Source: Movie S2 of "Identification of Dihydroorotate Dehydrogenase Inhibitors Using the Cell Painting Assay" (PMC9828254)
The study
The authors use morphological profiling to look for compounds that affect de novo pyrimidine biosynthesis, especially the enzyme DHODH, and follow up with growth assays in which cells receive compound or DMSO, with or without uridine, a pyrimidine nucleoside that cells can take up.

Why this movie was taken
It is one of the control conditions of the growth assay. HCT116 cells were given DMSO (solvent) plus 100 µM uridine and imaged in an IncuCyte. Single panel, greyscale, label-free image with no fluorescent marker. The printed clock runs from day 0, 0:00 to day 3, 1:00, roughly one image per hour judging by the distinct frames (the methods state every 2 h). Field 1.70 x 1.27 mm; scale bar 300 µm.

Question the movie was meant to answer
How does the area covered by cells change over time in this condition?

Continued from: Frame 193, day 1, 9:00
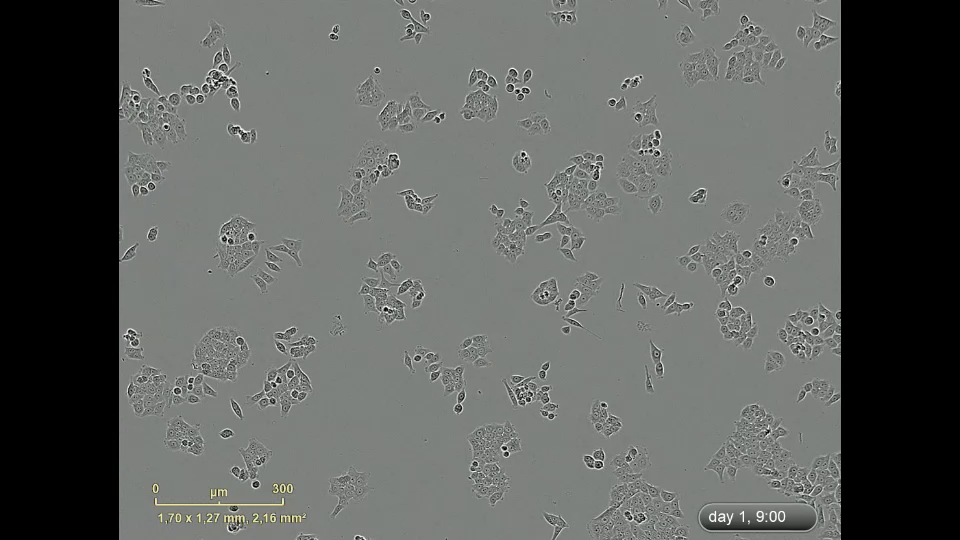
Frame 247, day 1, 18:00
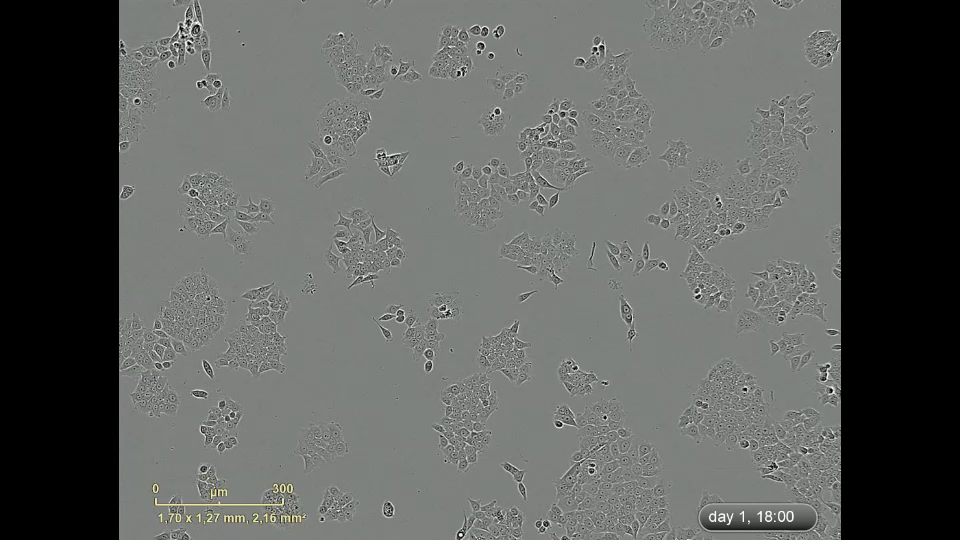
The balance now tips toward spreading, so accumulated daughters and islands turn into a gain in covered area of roughly two fifths. Compact rounded cells meanwhile fall by nearly half across the field, which suggests fewer mitoses as well as better adhesion. The smooth-edged central island flattens, meets its neighbour by about 12:00, and by 15:00 the two form one broad sheet. Protrusion, integrin adhesion and E-cadherin junctions probably cooperate here. The lower-left island changes similarly, from a gappy group with many round cells to continuous polygons, and the large island beside it contacts the patch on its left.

Mitosis continues in places: below the spindle bridge, a round cell at 15:00 is a pair by 16:00, and its daughters are pointed by 18:00. Elsewhere division falters. The cell beside the small upper group that rounded at 8:01 stays a sphere to 14:00 and is lobed at 15:00, but a single large oval cell lies there at 16:00 and attaches to the island. Delayed mitosis with failed cytokinesis is the likeliest reading.

Round bodies on one small island persist for nine hours, too long for a single normal mitosis; they may be extruded or dying, or simply attached poorly.

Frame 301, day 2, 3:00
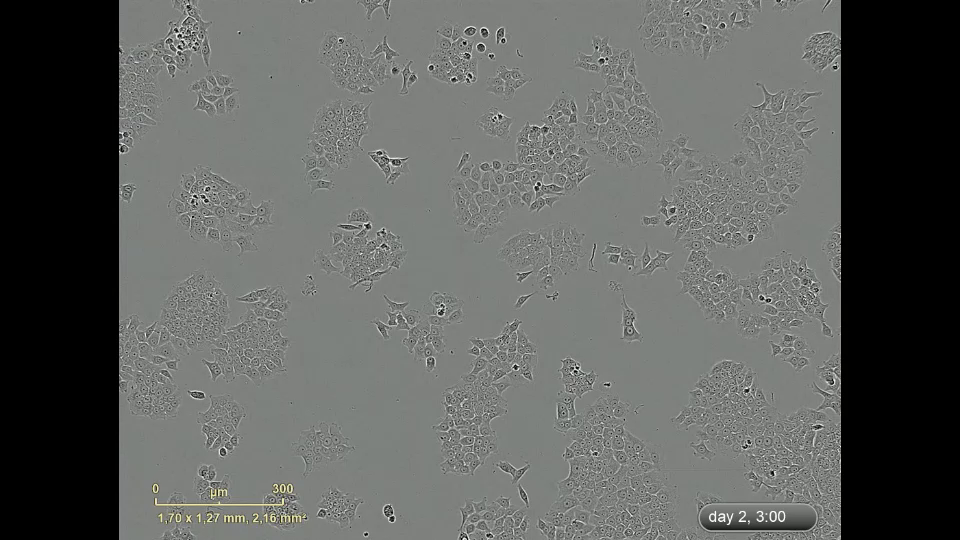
Islands go on merging, but area growth is slowing and few new cells appear. Beside the central spindle bridge, cells surround an open pocket at 22:00 and have largely closed it by 0:00; the spindles are later absorbed into a packed sheet. The star-shaped group joins the right-hand island by 3:00, the two islands below it meet, and the lower-right patches form an almost continuous sheet. Lamellipodia, new adhesions and E-cadherin junctions probably drive this more than proliferation does: an isolated trio of cells is still three, as at day 0, 21:00, and the short chain above it still holds about eight cells.

Many flat nuclei now show one round, dark nucleolus. Three other wells of this assay lack that look, keep many rounded, probably dividing cells, and already cover one and a half to two times as much surface. In HCT116 cells, DHODH inhibition causes early S-phase arrest and nucleolar fusion, both reversed by uridine [PMC7007433]. Pyrimidine shortage is therefore a strong candidate here, though nothing in this well measures it.

The centre-left island gathers bright, dark-cored bodies from about 1:00, and several round cells near the top stay round throughout. Death, extrusion or arrest is likelier than mitosis for these.

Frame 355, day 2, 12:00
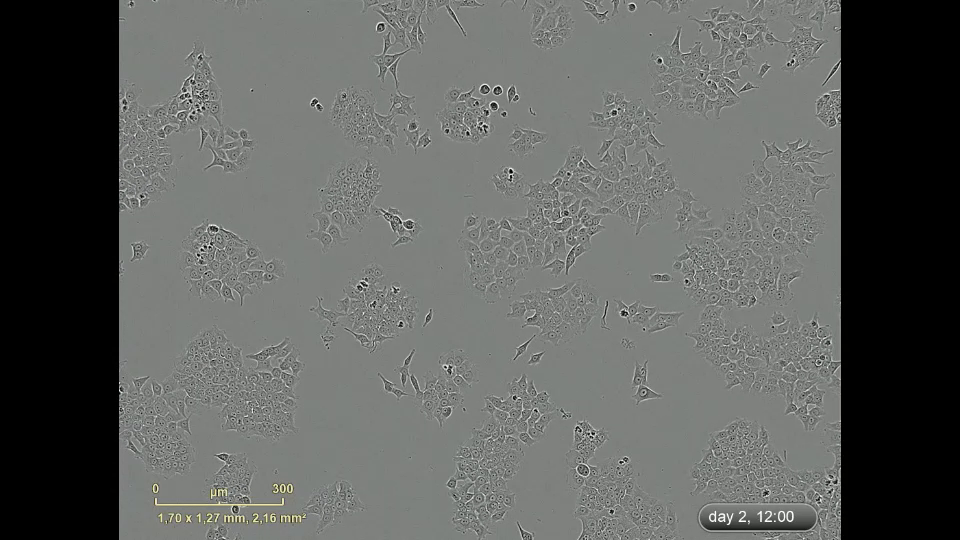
Growth in area has nearly stopped: joined islands flatten into smoother sheets while broad gaps between them persist, and coverage creeps from about 34 to 36%. In the central sheet, the tightly packed, bright-edged upper part loosens and becomes continuous with its right neighbour by 12:00. The rounded cells along the left lobe's upper margin flatten in by 10:00 to 12:00. Relaxing cortical tension and renewed integrin adhesion are probable causes. A slit that opens inside this sheet around 6:00 closes again, so tension is local and junctions adjust.

A large flat cell with a large nucleus, beside the lower right-centre island, rounds into a sphere at 8:00 and is still undivided at 12:00, possibly a delayed mitosis in a polyploid cell. In the eight-cell chain, one cell rounds by 8:00 but is a small dark body by 12:00, probably dead.

The round cells near the top stay round for all nine hours, and the centre-left island keeps its dark-cored bodies, so extrusion, arrest or death fits better than mitosis. Most cells stay attached and flat. With so much free surface left, contact inhibition explains the slowing poorly; a cell-cycle block fits better.

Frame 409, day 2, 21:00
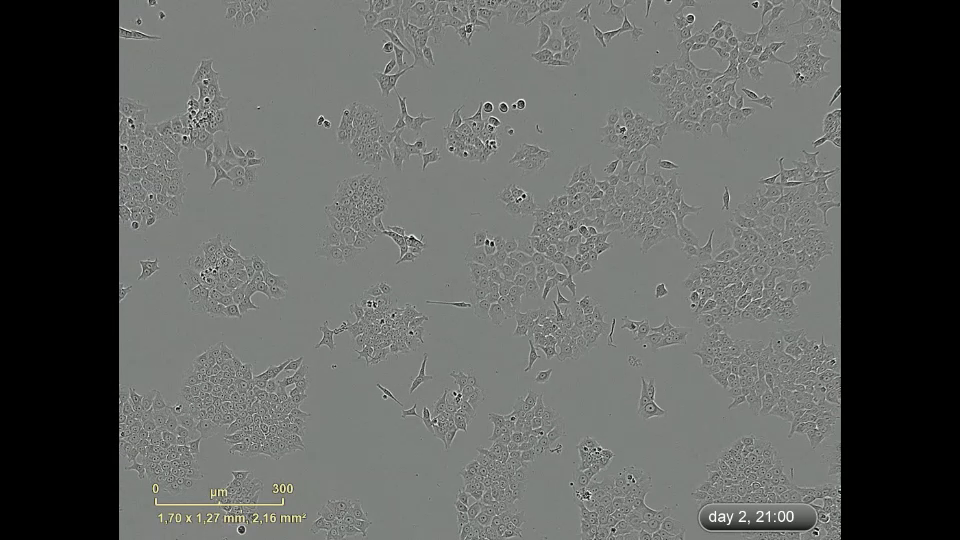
Covered area shows no net gain in these nine hours, although a few cells still divide and edge cells still explore. Along the upper margin of the central sheet's left lobe, cells round up by 15:00 and small round cells line the edge at 16:00. By 18:00 they are pointed and flat, consistent with division and quick respreading, and a new rounded pair follows by 20:00. Cells at the lower edge of this sheet extend points toward the island below, narrowing the gap. Nearby, a lone spindle turns, stretches to touch the sheet by 18:00, then lies just apart at 21:00 with a long trailing process, so contact does not guarantee junction formation. The isolated trio is still three cells, flat and with prominent single nucleoli, so these have gone two days without visible division.

The large sphere on the lower right-centre island persists to 18:00, then breaks into small dark bodies at 19:00. About ten hours of rounding, then fragmentation, suggest mitotic arrest followed by death, although abnormal division remains possible. Near the top, a spindle beside the persistent round cells rounds by 15:00 and stays undivided, again more like arrest or detachment than normal mitosis.

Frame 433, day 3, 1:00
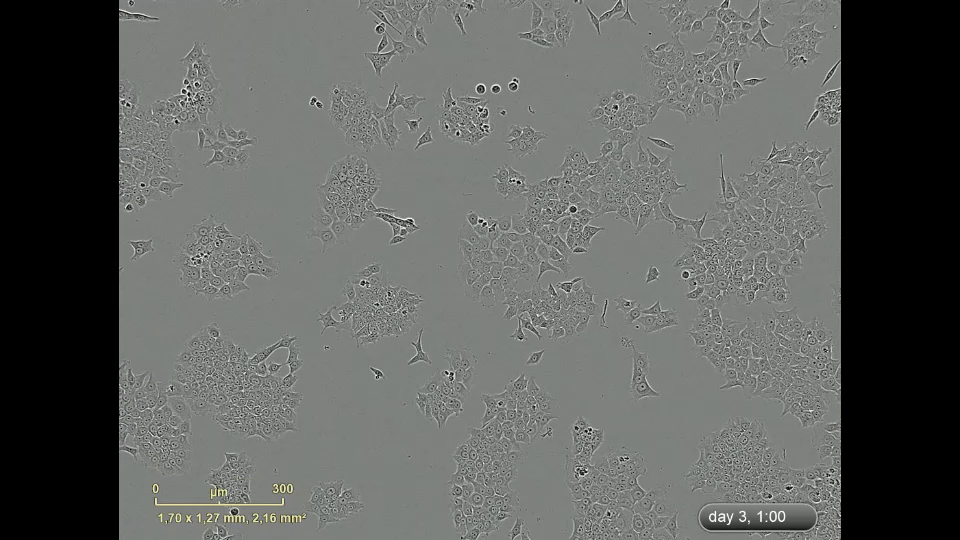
The population stays on its plateau to the end of the clock: occasional cells divide and edge cells shift, but coverage moves only from about 35 to 37%, within the scatter of the preceding hours. The lone spindle, just apart from the central sheet at 21:00, touches it by 22:00, shortens its trailing process by 23:00 and is no longer distinct at 1:00, probably having joined the sheet. In the island below, a cell that is round at 23:00 is two-lobed at 0:00 and its place holds flattened cells at 1:00, as expected after mitosis. Division is therefore rare rather than abolished. Tension also persists: small gaps between spindles of the large lower-left island widen into one pocket.

The three round cells near the top stay round, while a rounded cell beside them merges with the island's edge, so rounding there is not always terminal. Dark remnants stay on several islands, consistent with some death.

After 73 h the cells form broad, flat islands separated by free surface, many with a single prominent nucleolus, and the isolated trio is still three cells. This fits a mostly cytostatic block, as expected when DHODH is inhibited without uridine, better than an unlimited pyrimidine supply.

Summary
HCT116 cells attach to plastic, divide, join into islands, then largely stop expanding although free surface remains. Mitosis temporarily shrinks their footprint, and daughters regain it by spreading, so area lags behind cell number. At 0:00 many cells were still round; over the first 15 h they settled, spread and completed the first clear divisions. During day 1 daughters built compact islands, and by 18:00 these had flattened into broad polygonal patches while rounded cells became scarcer. During day 2 islands merged, but isolated groups stopped gaining cells, many nuclei showed one prominent nucleolus, and area levelled off at roughly a third of the surface. A few cells divided to the end; a few stayed round or fragmented. This pattern is not that of an uninhibited culture. It suggests that pyrimidine supply, or another requirement for the cell cycle, failed after the first day or so.

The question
The movie answers the question clearly: area rises, then plateaus. In a drift-corrected region, cells cover about 5% at day 0, 0:00, 10% at 15:00, 15% at day 1, 2:00, 28% at day 1, 18:00, 34% at day 2, 3:00 and 37% at day 3, 1:00. Outline choice changes the absolute values (4–8% at the start, 32–42% at the end), giving a five- to ninefold rise. The area doubles in about 17 h around the end of day 0, in 25 h by late day 1, and hardly grows in the last 24 h. Among five other wells of the assay, measured identically, three reach 87–94% and two stall at 37 and 47%. DMSO plus uridine is therefore an unlikely label. A DHODH inhibitor without uridine fits much better, but which compound cannot be read from the movie, and file order does not settle it.

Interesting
1. Growth stalls with free space left, while other wells become nearly confluent, so contact inhibition or exhausted medium explains it poorly. Delayed onset suits dilution of stored nucleotides over one or two divisions. Confident of the stall, moderately sure of the cause. Adding uridine at 40 h, with EdU and nuclear counts, would test it; in HCT116 cells DHODH inhibition causes early S-phase arrest that uridine reverses [PMC7007433].

2. Single, round, dark nucleoli stand out in this well and the two other stalled wells, but not in the three fast-growing ones. Pyrimidine loss makes nucleoli round and condensed in glioblastoma cells [PMC7707548] and fuses them in HCT116 cells [PMC7007433]. Flatter, sparser cells may also simply show nucleoli better. Moderately sure. NPM1 staining at matched density, with and without uridine, would distinguish these.

3. Some divisions fail. One cell stayed round from day 1, 8:01 to 14:00, became lobed, then appeared as one large cell; another stayed round for about ten hours on day 2 and fragmented. Replication stress carried into mitosis could cause both. Fairly sure of the timing, unsure of the cause. H2B and caspase-3/7 reporters, imaged every few minutes, would show it.

